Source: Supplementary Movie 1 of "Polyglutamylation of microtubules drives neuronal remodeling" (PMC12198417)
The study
The authors delete, in mouse motor neurons, enzymes that add or remove glutamate chains on tubulin, and examine microtubules and the postnatal remodeling of nerve-muscle synapses.

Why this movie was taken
It compares microtubule dynamics with and without CCP1 and CCP6, enzymes that remove glutamates from tubulin. Top panel: CCP1&6mnWT, littermate control. Bottom panel: CCP1&6mnKO, both genes deleted in motor neurons by ChAT-Cre. Age is postnatal day 9. Neurons express Thy1-EB3-YFP (grey); EB3 marks growing microtubule plus ends, which appear as moving bright spots called comets. Axons are filmed by widefield epifluorescence in acute, warmed nerve-muscle explants. Coloured lines appearing on the axons are probably comet trajectories, which the methods say were traced manually. The printed clock (cyan) runs from 0.00 to 2.70 sec over 55 frames, but the methods give 0.5 Hz acquisition (one frame per 2 s), so the clock may show playback time. No scale bar is visible.

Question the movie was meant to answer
How do EB3 comets compare between control and knockout axons in number, speed, direction and track length?

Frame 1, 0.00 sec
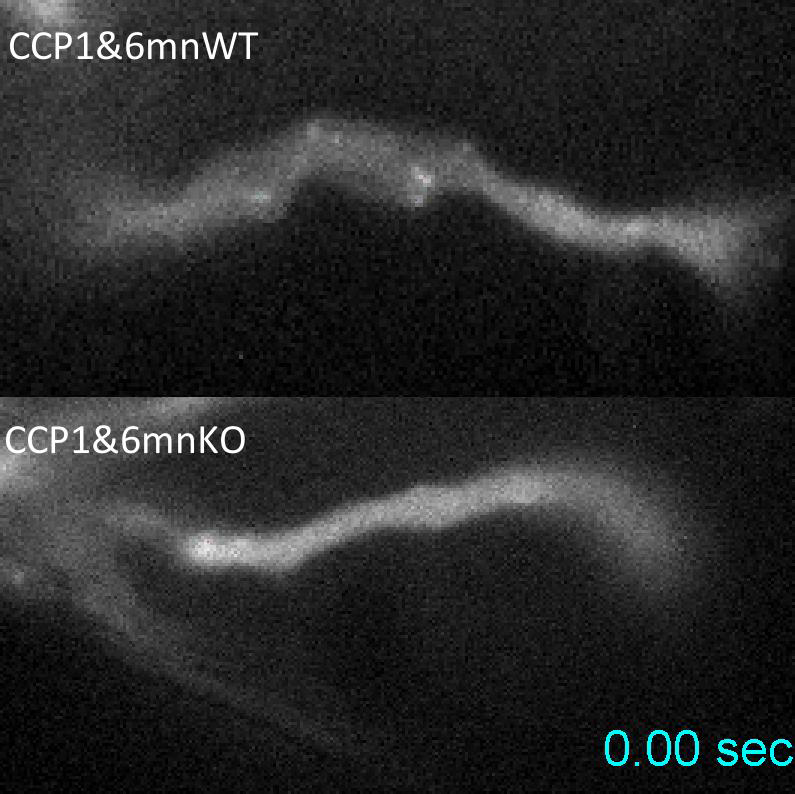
Each motor axon carries an overlapping array of microtubules, the tracks for transport to its synapses and a support for its branches. In axons generally, most plus ends point toward the terminal. EB3 binds the freshly added tubulin cap at a growing plus end and leaves as that lattice matures, so a comet marks growth and disappears when growth stops; stable or shrinking microtubules stay unmarked. At postnatal day 9, motor axons are still pruning surplus inputs to muscle fibres, and earlier work links branch dismantling to microtubule loss through the severing enzyme spastin. Glutamate chains on tubulin tails can recruit spastin, and CCP1 and CCP6 trim them. Knockout axons should therefore carry longer chains, and the movie asks whether this alters plus-end growth.

At the outset, the control axon holds several EB3-rich puncta over a diffuse EB3-YFP pool, clustered near its bends and mid-length; these are candidate growing ends. The knockout axon shows a smoother, brighter signal with one strong spot near the neighbouring axons and few distinct puncta. Its brightness may reflect expression or focus rather than more growth. One frame cannot separate moving comets from static aggregates, nor reveal which way the terminals lie.

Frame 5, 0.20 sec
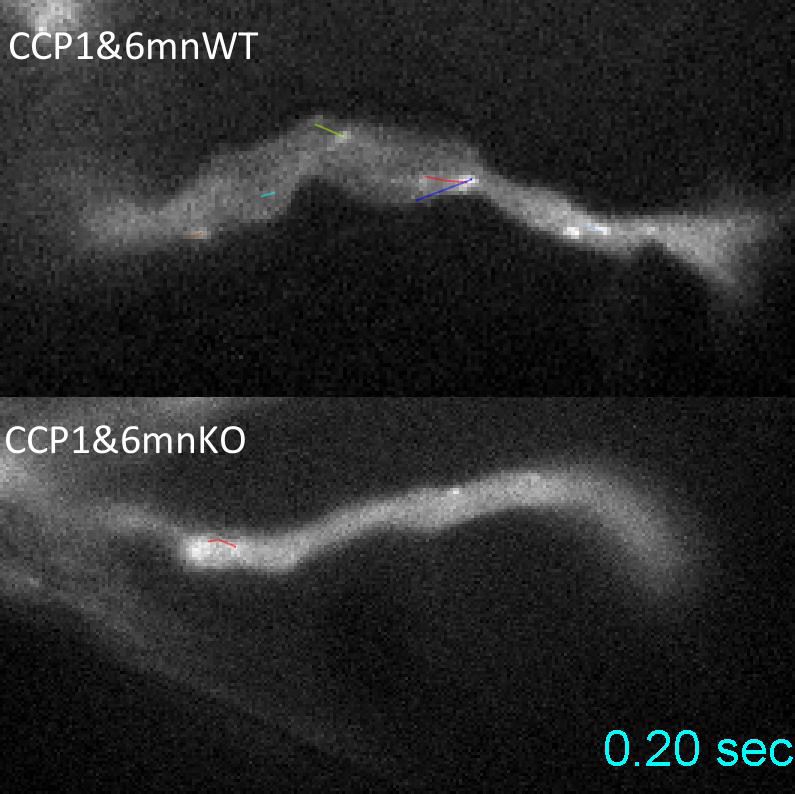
Microtubules in the control axon are growing at several sites at once, and the comets that can be followed advance the same way along it, as expected if the array has uniform polarity. Two EB3 caps at mid-length run along converging paths into the narrowing, where they can no longer be told apart; they are probably separate microtubules squeezed together, not fusing. Other comets creep through the thinner stretch beyond, and one leaves the upper bend. Near the lower bend, a short track stops lengthening as its spot fades, so that microtubule probably paused or began to shrink, although the cap could have left focus.

The knockout axon still supports growth: one comet is traced, heading away from the neighbouring axons, and a new spot appears mid-length without yet showing movement. Its strong spot stays put, so it is not itself a moving comet. Fewer tracks here could mean less growth, or weak comets masked by the brighter EB3 pool. At 0.5 Hz acquisition, this interval covers about 8 s.

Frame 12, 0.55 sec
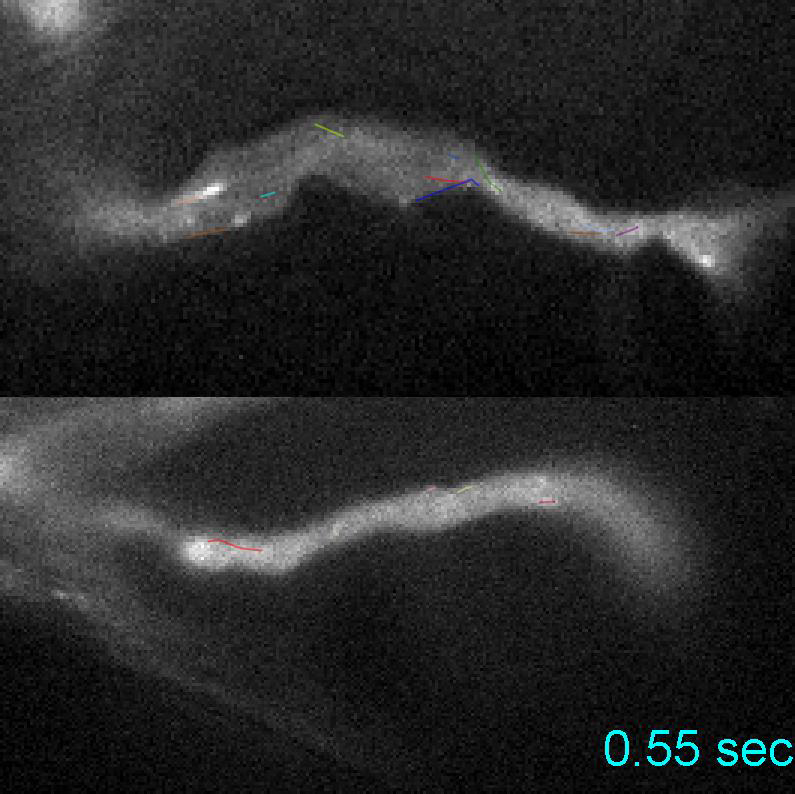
Growing ends turn over in the control axon, and not all of them point the same way. A strong EB3 cap appears near its lower bend and advances along the axon, briefly looking like two adjacent spots, so two microtubules may be growing there in close succession. Nearby, another track lengthens and then stops, but a dim spot lies just beyond it, leaving it unclear whether that growth ended. At the upper bend the cap is gone, so that microtubule has probably stopped growing. Of the two converging mid-length tracks, only one extends slightly into the narrowing, favouring separate microtubules. Where that track began, an untraced EB3 spot creeps backward along the axon's edge for about 12 s. It is probably a microtubule of reversed polarity; in zebrafish sensory axons 4-6% of comets run backward (PMC5397401). Fresh tracks follow the thinner stretch in the main direction, and an untraced cap moves outward beyond the constriction, so the tracing misses some growth.

The knockout axon also starts new growth. Its first track lengthens, the mid-length spot has now moved away from the neighbouring axons, and two other short tracks appear. Loss of CCP1 and CCP6 therefore does not abolish plus-end growth. Fewer tracks have accumulated than in control over these roughly 14 s, but the control axon is wider and the knockout's brighter EB3 pool could hide weak caps.

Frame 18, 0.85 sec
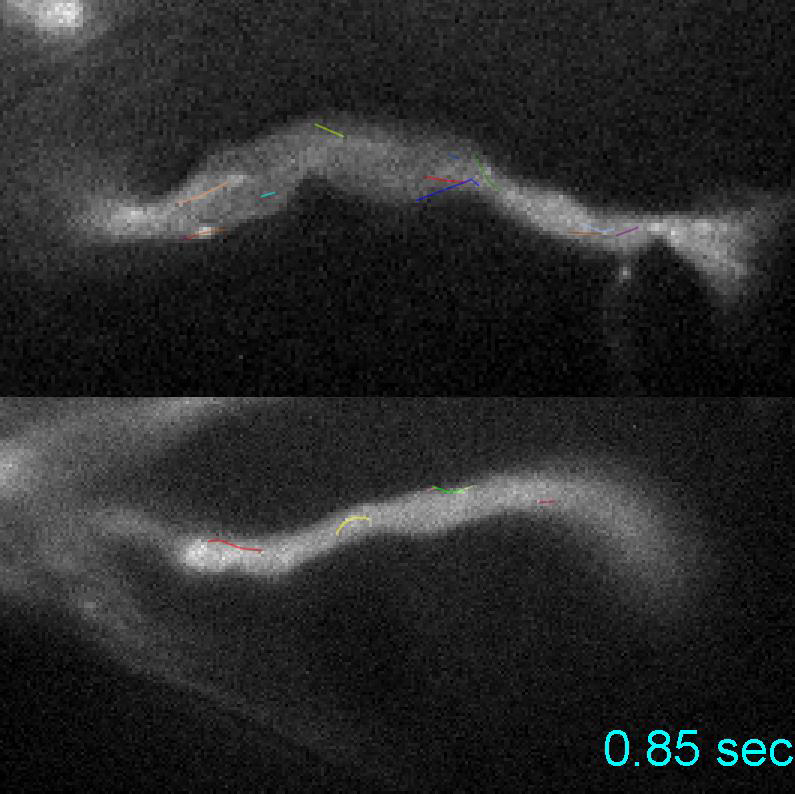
Growth in the control axon is repeatedly using the same paths. The strong EB3 cap near the lower bend advances and dims along its lengthening track, so its microtubule kept growing but its cap probably shrank or left focus. Below it, the dim spot past the finished track fades without extending it, suggesting that growth ended. A new cap then lights up at that track's start and follows it in the same direction: probably a neighbouring microtubule in the same bundle, though rescue of a partly depolymerised one is possible. In the thin side process, an EB3 spot appears and over about 6 s moves toward the parent axon, at a pace like that of the axon's own comets. If it is a growing end, its plus end points toward the parent axon, the reverse of what is expected in an outgoing branch; the process could instead be an input joining here. It is not traced, and a tilt through focus could exaggerate the movement.

In the knockout axon, the first track has stopped, while a new comet curves through mid-length away from the neighbouring axons and another retraces the earlier path farther along. New growth therefore continues without CCP1 and CCP6, and over these roughly 12 s the control's lead in traced comets does not clearly widen.

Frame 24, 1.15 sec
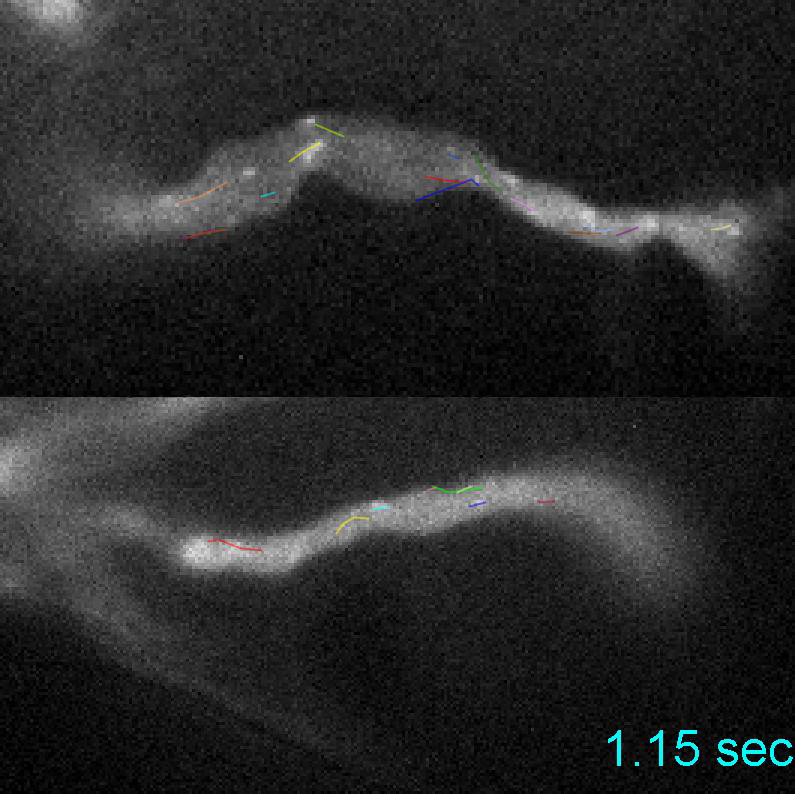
Plus ends keep growing along most of the control axon. A strong EB3 cap climbs into the upper bend, another enters the thinner stretch, and a bright one appears beyond the constriction, moves outward and dims. All three travel in the main direction, so that orientation also prevails in the outer region. The dimming probably reflects cap loss or a focus change. Other spots, at the upper bend and at the constriction, shift too little to count as growth. Near the lower bend, the following cap has vanished. The side process's spot moves a little closer to the parent axon and is lost near the junction while the process itself dims, so arrival, loss of focus and the end of growth cannot be separated.

In the knockout axon, the comet reusing an earlier path advances, and two short new tracks form, also heading away from the neighbouring axons. One starts where an earlier curved track ended, consistent with resumed growth or a neighbouring microtubule. Over about 12 s, control gains three tracks and the knockout two, too small a difference to establish altered initiation.

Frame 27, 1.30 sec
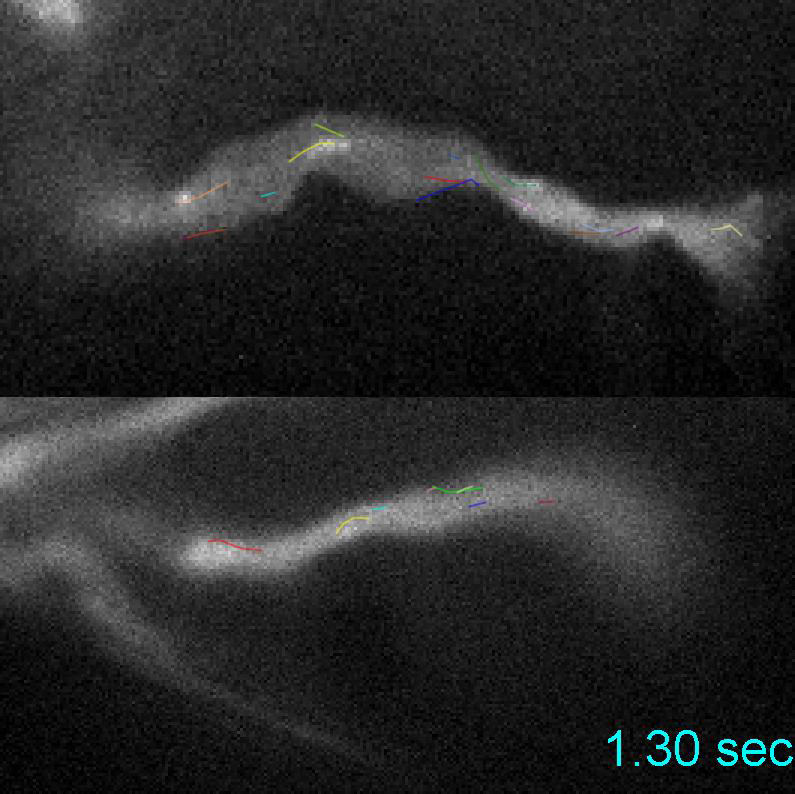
Microtubules in the control axon keep extending through its bends and narrowings. The strong EB3 cap rounds the upper bend with its track lengthening behind it, and the growth beyond the constriction turns along the outer region. A new comet moves from the narrowing into the thinner stretch, again in the established direction. Near the lower bend, EB3 brightens at the start of the path taken by an earlier strong comet but barely advances. It may be a cap beginning to grow there, perhaps on a neighbouring or rescued microtubule, and its next movement should tell.

The knockout axon gains no clear new track and its existing ones stay the same length, while the mid-length spots dim, leaving one faint spot near the start of the curved track. Growth may have paused, but this axon blurs as its neighbours sharpen, so a focal shift could hide weak caps. Over about 6 s, this lull is not evidence that losing CCP1 and CCP6 suppresses growth.

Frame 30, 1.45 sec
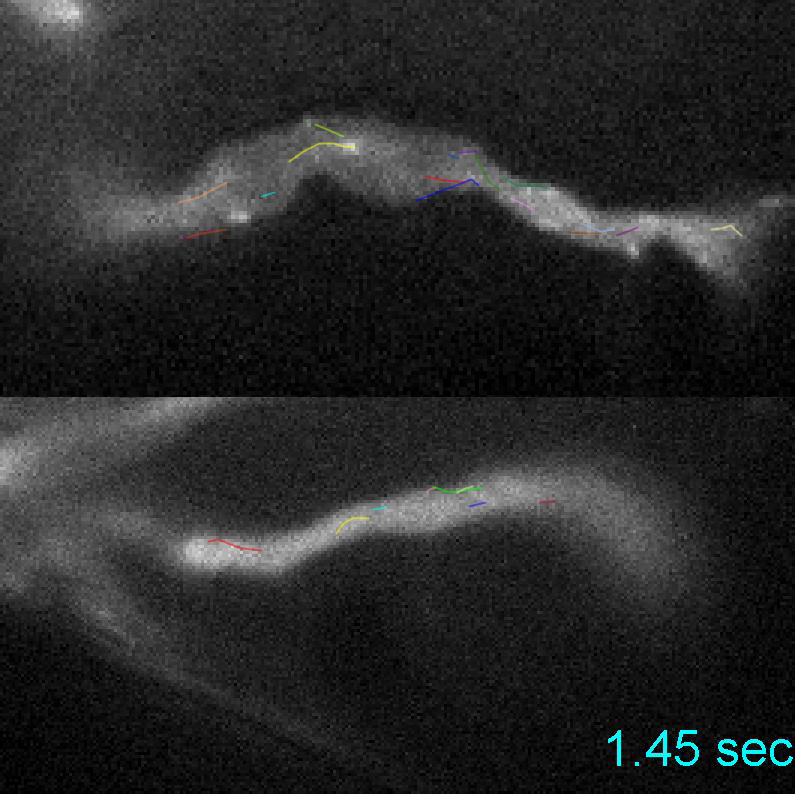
Microtubules in the control axon keep growing, but not every EB3 spot becomes a run. The strong cap passes the crest of the upper bend with its track lengthening behind it, so this is one of the longer uninterrupted runs so far. A new short track starts just before the narrowing, and one in the thinner stretch extends as EB3 flares at its tip and then dims. The bright spot awaiting movement near the lower bend vanished without advancing, so it probably was a brief growth attempt or left focus. Other spots appear at both bends and below the constriction, without clear travel yet. A spot in the thin outer process shifts slightly outward, hinting at growth there.

The knockout axon again gains no track, and its faint mid-length spot is gone. Its outline is now sharper, which makes defocus a weaker explanation for the lull, though a bright EB3 pool could still mask caps. About 12 s of quiet in one axon remains too little to establish suppressed growth.

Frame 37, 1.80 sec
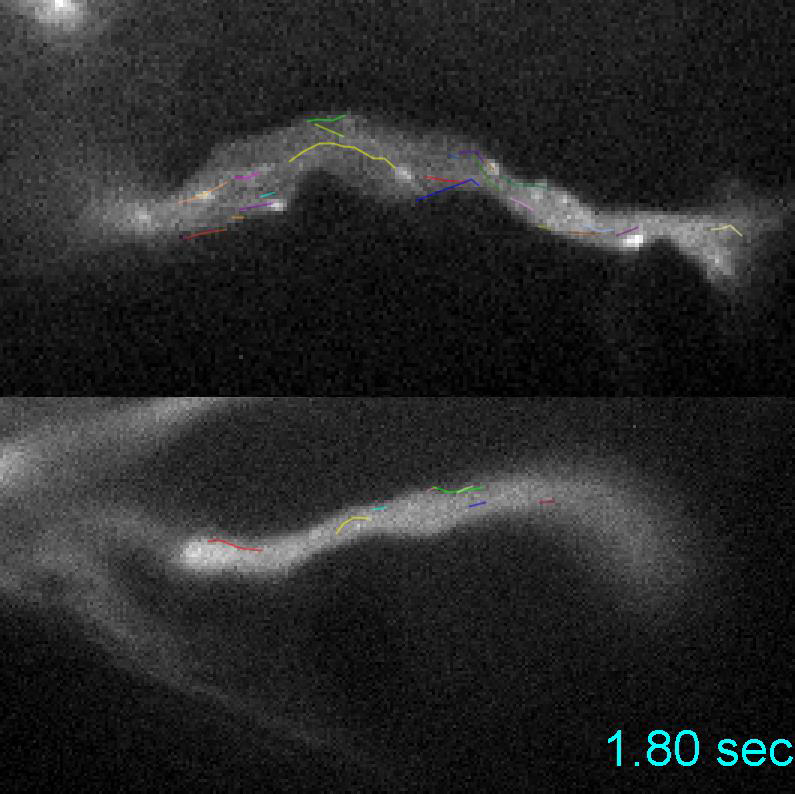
Plus-end growth picks up in the control axon while the knockout stays nearly silent. The strong EB3 cap continues down from the upper bend toward the narrowing, dimmer but still growing, in the longest run traced so far. The spot waiting at the crest of that bend now runs briefly along the axon's edge and fades, so it was probably a paused end that resumed. The waiting spot near the lower bend yields only a very short track, but two brighter caps then start beside it and advance side by side, suggesting neighbouring microtubules. All go in the established direction. At the near side of the constriction, EB3 brightens strongly but has no track yet.

The knockout axon gains no new track; a faint spot sits by the end of its curved one, and another has just lit up between the lower curve and that track. Its traced lull now spans about 26 s. Control gains about six tracks over these 14 s, so the gap in initiation is now widening. That fits less frequent growth without CCP1 and CCP6, but the control axon in view also covers more than twice the area of the knockout's, and weak caps could go untraced.

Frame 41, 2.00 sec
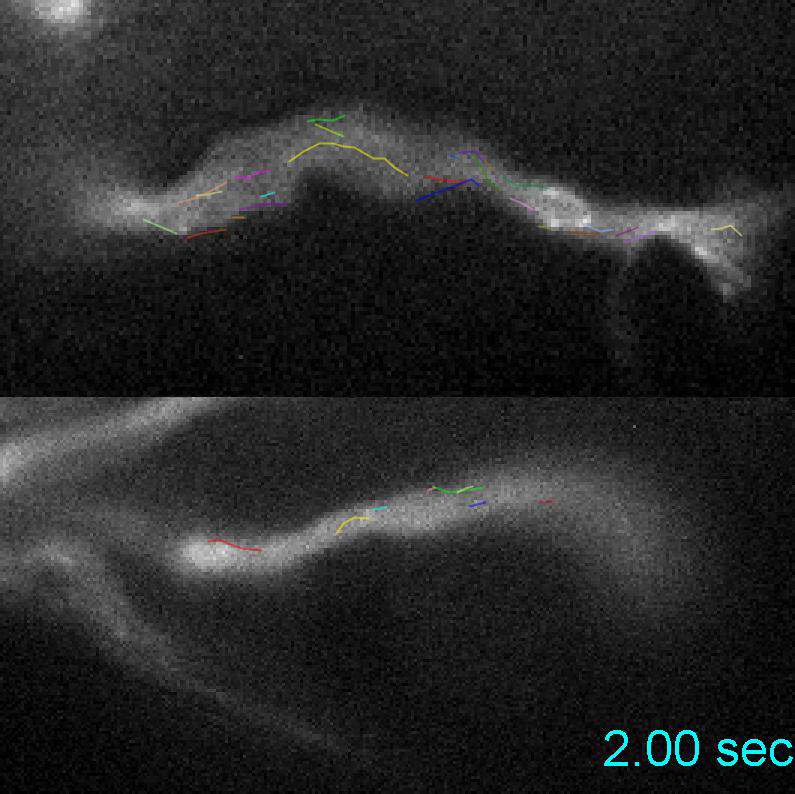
The control axon keeps turning waiting EB3 spots into growth while older runs end. The bright cap at the constriction now advances in the established direction and dims along its new track, so it was probably a plus end that had paused or was just starting. Near the lower bend, a second new run follows the path of the earlier strong cap, and a third starts upstream and stops where another earlier track began. That fits several microtubules growing one after another through the same bundle. The long run from the upper bend extends slightly before its cap fades, and the two side-by-side caps lengthen their tracks and disappear, probably because growth stopped. EB3 also flares along the thinner stretch, without a new traced run. The side process reappears, more likely by refocusing than by new growth.

The knockout axon gains no track, stretching its traced lull to about 34 s against three more starts in control over 8 s. One dim, untraced EB3 spot does advance slowly beyond its lower curve, away from the neighbouring axons, so growth there has probably not stopped completely. The axon then blurs as a neighbouring axon sharpens, so this interval adds little weight to suppressed growth.

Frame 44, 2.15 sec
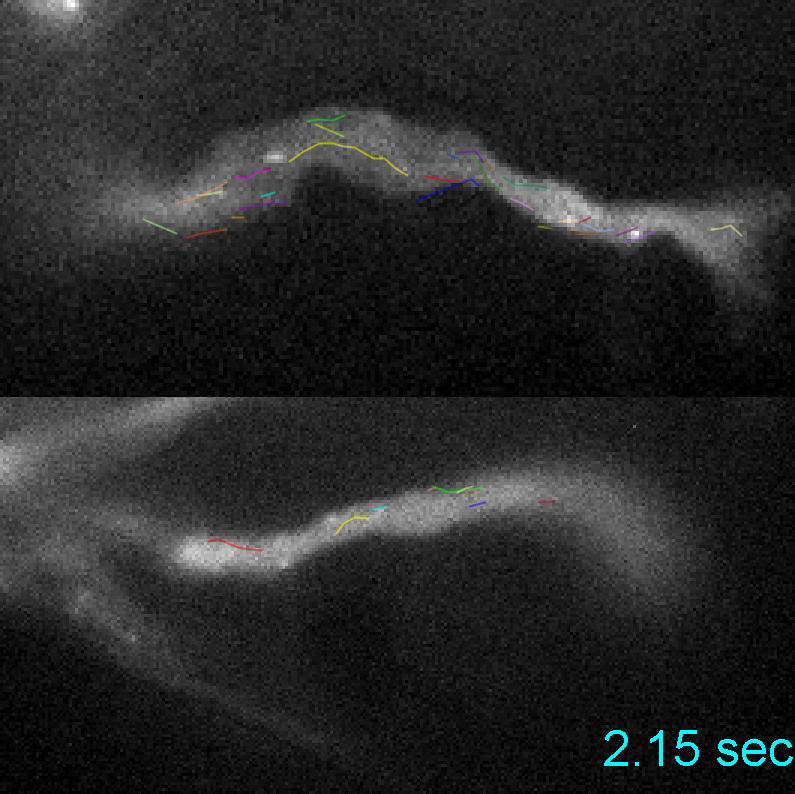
Microtubules in the control axon keep supplying growing ends, though few have yet become runs. In the thinner stretch, two short tracks appear one after the other beside bright EB3 caps, the only clear additions in about 6 s. Strong EB3 spots also appear just upstream of the long upper-bend track and at the constriction. They are probably caps on microtubules using paths that others have already followed, but both appear in one step, just as the side process vanishes and the axon's edge sharpens. They may therefore have come into focus while already growing, and only their next movement can show growth. The EB3 that brightened at the lower bend disappears in that same step, so its loss does not show that growth stopped.

The knockout axon adds no track, taking its traced lull to about 40 s. As its outline sharpens, dim EB3 spots show at its lower curve and just before the curved track. They have not yet moved, so they may be new plus ends or ends that were hidden while the axon was blurred, and the case for a true pause is no stronger.

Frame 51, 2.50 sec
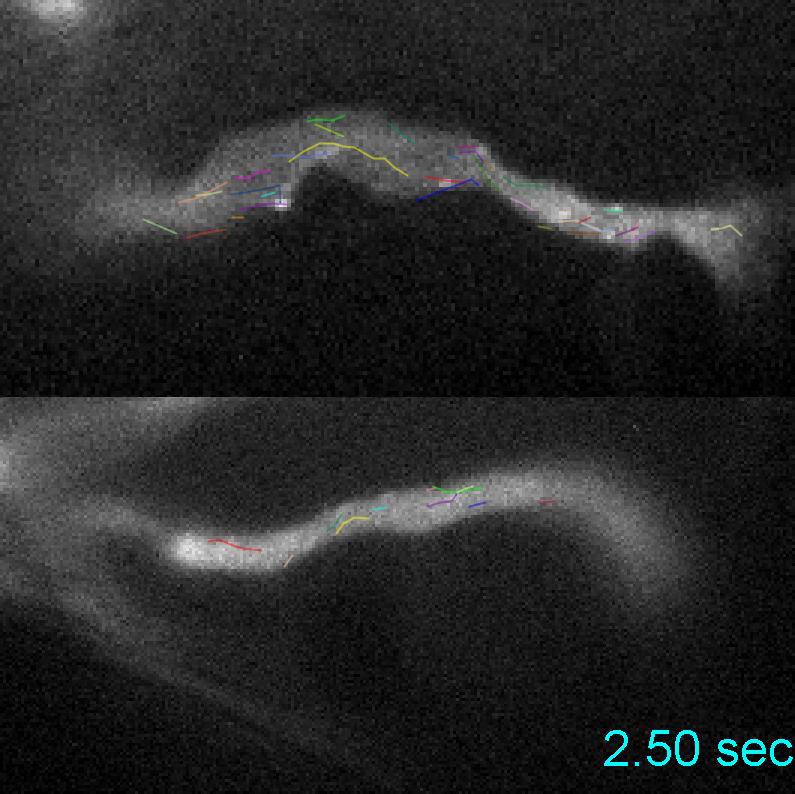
Traced plus-end growth resumes in the knockout axon while the control keeps starting runs. Three short knockout tracks appear, one near its lower curve, one beside the curved track and one at mid-length, ending a traced lull of about 44 s. The first two begin where dim EB3 spots had just lit up, and all head away from the neighbouring axons. Losing CCP1 and CCP6 therefore leaves this axon able to restart growth, and the lull now looks like a gap between infrequent events rather than a lasting stop. The caps leading these tracks are much dimmer than the strong control ones, so others could have been missed, especially while the axon was blurred.

In control, the cap waiting upstream of the upper bend proves to be growing: it rounds the inner curve and dims. A bright cap lights up at the lower bend and advances toward that curve, where EB3 still sits. Other short tracks form past the upper bend, at the narrowing and in the thinner stretch. The constriction's spot vanishes without a clear run. Control gains about five tracks over these 14 s, so its lead in initiation grows only modestly.

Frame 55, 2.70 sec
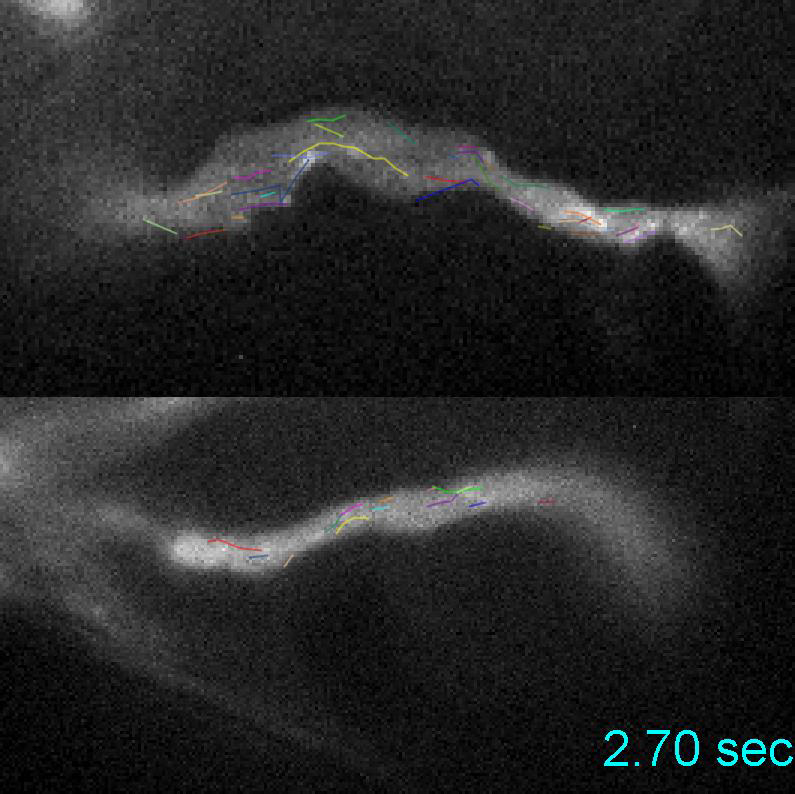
Microtubules keep growing in both axons as the movie ends, and the knockout's recovery continues. In control, the strong cap at the lower bend climbs the inner edge into the upper bend, so EB3 lighting up there did mark a growing end. In the thinner stretch, a new cap brightens and advances toward the constriction, while a track beside it lengthens in the same direction.

The knockout axon starts three short runs, two around mid-length and one near its lower curve, against one in control over about 8 s. That weakens the earlier suggestion of a steadily widening initiation gap: knockout growth here looks sporadic and clustered.

Over the whole recording (about 108 s), control accumulates about 34 traced runs and the knockout 14, and its longest is more than twice as long. But the control axon in view also covers about 2.4 times the area, so if both panels share one magnification, traced runs per area are nearly equal. Traced comets keep one direction in each axon; only two untraced control spots, one in the axon and one in the side process, ran the other way, so nothing points to altered polarity in the knockout. Its caps are dimmer, through weaker growth or focus. With one axon each, differences in frequency, speed and length remain unproven.

